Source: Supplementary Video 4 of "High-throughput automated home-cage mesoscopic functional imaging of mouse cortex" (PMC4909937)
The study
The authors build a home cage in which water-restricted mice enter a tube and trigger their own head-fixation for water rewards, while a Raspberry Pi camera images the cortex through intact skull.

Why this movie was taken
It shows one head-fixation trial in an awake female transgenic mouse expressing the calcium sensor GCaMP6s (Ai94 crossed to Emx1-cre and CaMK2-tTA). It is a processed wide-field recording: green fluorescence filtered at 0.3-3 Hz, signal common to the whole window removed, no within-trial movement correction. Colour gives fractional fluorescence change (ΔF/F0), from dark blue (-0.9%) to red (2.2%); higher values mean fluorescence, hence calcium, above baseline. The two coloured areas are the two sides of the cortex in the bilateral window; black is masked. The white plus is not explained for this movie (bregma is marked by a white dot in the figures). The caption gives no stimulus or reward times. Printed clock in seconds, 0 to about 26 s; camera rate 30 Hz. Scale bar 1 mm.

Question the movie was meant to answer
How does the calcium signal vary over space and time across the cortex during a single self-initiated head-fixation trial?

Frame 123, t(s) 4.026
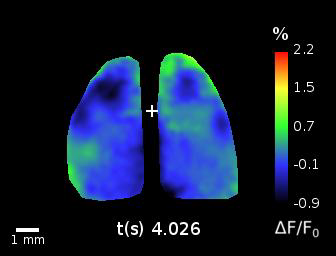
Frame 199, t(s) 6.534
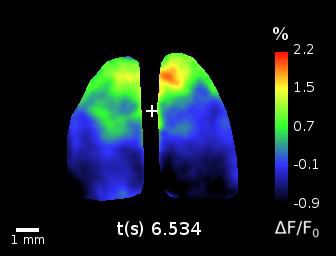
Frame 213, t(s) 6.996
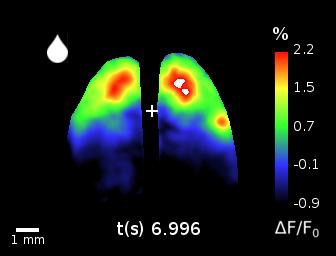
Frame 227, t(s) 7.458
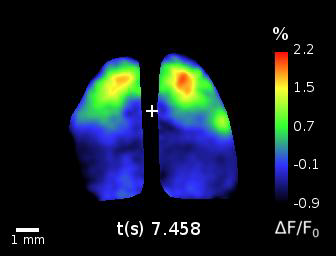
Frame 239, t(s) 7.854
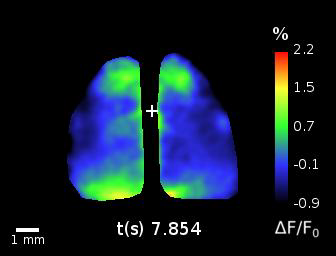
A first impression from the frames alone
A focal, paired lateral frontal low appears before both water drops and turns into strong activation after them. Seen: at 3.8-6.0 s (frames 115-183), a compact low sits in each hemisphere while medial frontal cortex beside it rises. The same pair returns at nearly the same place at 15.0-16.5 s (frames 457-502), deepest on the left just before the second drop. By 17.29 s the left frontal peak covers that former low. A right-sided hole, somewhat more lateral, still remains within the rising surge at 16.83 s. The first low partly fills before its drop, so the two trials are not identical. Established: removing a window-wide signal can shift whole maps up or down, but does not easily make a small hole beside a rise. From memory, not checked, delayed-licking studies in mice report orofacial motor suppression with secondary motor activation during waiting. Inference: the mouse may be holding back licking, with primary motor cortex suppressed while secondary motor cortex is engaged. A zero-phase high-pass filter could also create a dip before a surge, although the medial rise and the 1.5-3 s lead fit that poorly. The notes mention the patch but not its return or its conversion to activation.

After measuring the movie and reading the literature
Paired motor-cortex spots lag before predictable water drops
In one processed movie from one mouse, a small spot of outer frontal cortex on both sides of the brain stays dim before each of two water drops while the cortex beside it brightens, and the spot lights up once the water arrives.

What could not be tested comes first: no licks, paw movements or calcium-independent light were recorded, single fixations behind Video 4 are not available, and its global removal cannot be undone. Any cause is therefore inference.

What is seen: before 2 of 2 water drops in Video 4, a small lateral frontal patch on each side stays dark while nearer-midline cortex is brighter. The pair lies about 2 mm from the midline and 1 mm ahead of the plus, and its centres move by about three pixels between episodes. Both patches are low together in 69% and 93% of pre-water frames and 1.6% of others, though sites and windows were chosen from these data.

The wording needs narrowing. The right patch before the first drop is no lower than between rewards, and the left is lower by only 0.2-0.3%, about the plotted standard error. The drinking response peaks 0.6-0.7 mm medial and anterior of the low, so the low site is on its flank.

Across the movies the count is 3 of 6 drops. Raw Video 3, with no filter or global removal, shows lateral sites lagging medial ones by 1.6-1.9% just before its second drop, but hardly before its first, and it shows some split late in the trial as well. Video 5 shows none. Raw hindlimb cortex also rises (all). In Supplementary Figure 5, none of three GCaMP mice clearly shows the focal pair, and one shows an anterior rise before water. The pattern is not shown beyond one recording.

One side result may matter more. Video 4, captioned a single trial, fits the published 18-trial average (r = 0.997); Video 5, captioned the average, does not. Video 4 is 4.4 times less noisy and keeps slow signals that the stated filter should remove. I infer that the captions are probably exchanged. Video 4 would then be a mean over fixations, and filter ringing would not explain its low.

My best account is that a lateral motor focus fails to join a rise before a predictable drop (about 50%), with over-subtraction of the global signal the main rival. Figure 4a already displays the spots without comment. The nearest known result is brief, cue-triggered orofacial suppression that restrains early licks (PMC8285666); an uncued, seconds-long, fixed-interval version would be new. 'Primary motor cortex is suppressed to hold back licking' is not shown, and untrained mice in this system's successor licked vigorously in anticipation. The deciding test aligns unfiltered, haemodynamically corrected traces to first lick, with omitted and mistimed drops.

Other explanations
1. Over-subtraction by global signal regression, about 22% as main cause. For: lateral levels hardly differ from inter-reward levels; the Video 4 global mean is flat, so it was removed (SD 0.04%). Against: raw Video 3 keeps the gap before drop 2, though hardly before drop 1. The direct test (Video 4 without regression) cannot be run.
2. Movement or posture before water engaging medial and hindlimb cortex, with nothing special at the lateral site, about 13%. For: raw hindlimb rise (4.42% at 15.8-16.6 s). Against: nothing measured; no behaviour record.
3. Haemodynamic or vessel signal, about 10%. For: the right low touches a dark vessel; no reflectance. Against: weak fit to vessel darkness (r = 0.36, 0.20); the left low lies inside a vessel loop; two GFP montages are near flat.
4. Pre-dip from a zero-phase high-pass filter, under 5% for Video 4. For: simulated ringing of -0.2 to -0.64 of the peak at -0.2 s, and the paper states this filter. Against: Video 4 has most of its power under 0.25 Hz, and the low is off the evoked peak. It could explain the broad frontal lows before water in Video 5.

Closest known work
PMC8285666 (passages read) is nearest: wide-field imaging in a delayed-licking task, where orofacial sensorimotor cortex is transiently suppressed after a whisker cue, followed by a rise in secondary and other motor areas, and the suppression helps to withhold early licks. Same: orofacial or lateral motor decrease near a medial or secondary motor rise before licking. Left as new: no cue, a fixed interval, 2-3 s long, and mainly relative; shown here in one mouse.
PMC7332290 (passages read): follow-up home-cage system with trained lick suppression; delayed frontal and lateral motor activation; it notes vigorous anticipatory licking in untrained mice, which speaks against assuming that this mouse withheld licks. No focal pre-reward low in the passages read.
PMC8186564 (abstract and opening passages): motor cortex recruitment depends on temporal expectation; no paired low in the passages read.
PMC6859494 (abstract only): tongue-jaw M1 encodes licking direction.

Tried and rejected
Filter ringing as the cause in Video 4: rejected, as 63% of its power lies below 0.25 Hz. Vessel tracing or motion edges: weak fit. Map correlation as proof of return: set aside, random windows reach 0.76. Video 5 as the replicate average: rejected on fit to the published average. One shared trial behind Videos 3, 4 and 5: not supported; the largest away-from-water correlation of filtered site signals is 0.41 (Videos 3 and 4), with Videos 4 and 5 at 0.33 and Videos 3 and 5 at 0.14. Pixel-level reprocessing of raw Video 3 was too noisy to reproduce Video 4 (median frame correlation 0.16), so site averages were used.

